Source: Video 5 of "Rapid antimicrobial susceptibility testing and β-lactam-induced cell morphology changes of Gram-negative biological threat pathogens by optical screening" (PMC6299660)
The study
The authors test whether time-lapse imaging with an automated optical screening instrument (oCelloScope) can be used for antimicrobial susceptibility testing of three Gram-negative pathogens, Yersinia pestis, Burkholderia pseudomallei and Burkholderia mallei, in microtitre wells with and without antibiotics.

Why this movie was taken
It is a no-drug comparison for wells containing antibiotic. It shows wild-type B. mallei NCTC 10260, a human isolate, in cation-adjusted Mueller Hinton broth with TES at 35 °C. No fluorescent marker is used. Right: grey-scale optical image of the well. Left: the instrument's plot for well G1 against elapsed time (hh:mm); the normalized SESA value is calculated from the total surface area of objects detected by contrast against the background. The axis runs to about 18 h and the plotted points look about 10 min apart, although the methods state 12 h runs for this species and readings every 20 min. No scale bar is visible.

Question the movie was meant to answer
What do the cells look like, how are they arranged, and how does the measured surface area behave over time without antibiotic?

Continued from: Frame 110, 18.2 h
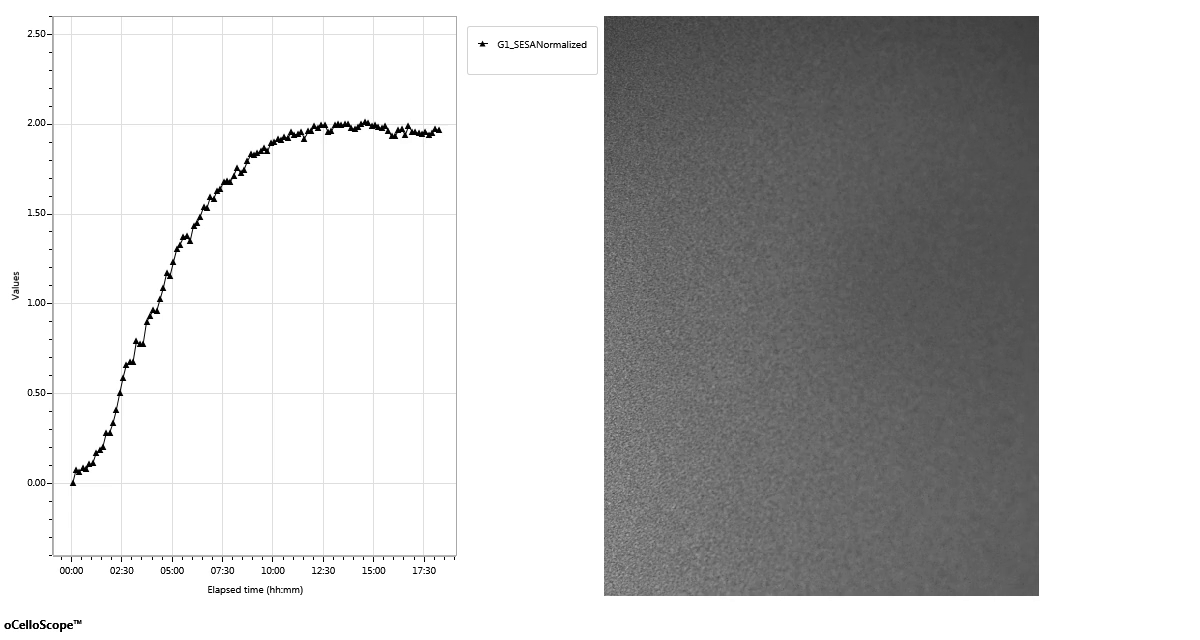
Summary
*Burkholderia mallei* rods take up nutrients, build ribosomes and envelope, elongate and divide; without drug, nothing blocks this cycle. The well begins with only sparse specks. SESA leaves its baseline within the first hour, fine specks multiply from about 1.5 h, and SESA rises fastest between about 1.5 and 2.7 h. It reaches 1.17 by 4.7 h, when fine grains fill the brighter part of the well. Repeated growth and division, with daughters separating, best explain this, although settling may add to the early signal and no single division was resolved.

The grain then thickens into an even stipple while SESA climbs more slowly: 1.58 at 7.0 h and 1.96 at 11.7 h. It levels near 2.00 from about 12.5 h, peaks near 2.01 at 14.6 h, and ends near 1.97 at 18.2 h. The well itself keeps darkening through this plateau and steadies only after about 16 h, so biomass probably goes on rising after SESA saturates and stationary phase comes late. Nothing visible suggests widespread lysis.

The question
The movie answers partly. It clearly shows the surface-area behaviour: a short slow start, a steep early rise, gradual slowing and a plateau from about 12 h, all readable in the 18.2 h plot. SESA tracks the base-10 logarithm of detected area, so the plateau stands for roughly a hundredfold gain. It also shows the arrangement at population scale: sparse specks give way to dispersed, even grain without obvious chains, filaments or large clusters. Such structures would have shown: ceftazidime-treated cells of this strain form visible tangled filaments, and drug-free *B. pseudomallei* ATCC 23343 forms visible clusters. Cell appearance is poorly answered. The grains are too small to reveal rod shape, length or septa, so pairs, short chains or modest elongation could be missed. Deep shading late in the run weakens the evidence, and the curve cannot report viability.

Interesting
First, the population spreads evenly instead of forming visible microcolonies, although *B. mallei* is known to be non-motile [PMC4364355]. From about 7 h the grain pattern is reshuffled between ten-minute readings while lodged debris stays put, so most cells are probably suspended and moved by Brownian motion and currents, not attached. I'm confident of the pattern, less of the cause. Higher-magnification tracking, with capsule or adhesin mutants, would test it.

Second, the rise slows on average after about 2.7 h, when cells cover only a small part of the well. On the logarithmic reading, the area doubling time lengthens from about 50 min to 1.7 h by 4.7–7.0 h. The ceftazidime-treated well of the same strain, where cells elongate into filaments, instead rises almost straight to about 1.8, so the measurement is not saturated at such low values. Growth per cell may fall early, or small suspended cells may be detected less completely than filaments. Parallel viable counts, optical density and oxygen readings would separate these.

Third, the well loses about a third of its brightness between 11.7 and 18.2 h while SESA stays nearly flat. The two drug-treated *B. mallei* wells compared do not darken, and drug-free *B. pseudomallei* darkens strongly during its own SESA plateau, so rising turbidity is the likeliest cause. I hold this with moderate confidence, because the lopsided advance suggests that meniscus or condensation also contributes. Focus stacks, optical density and a cell-free well would test it.

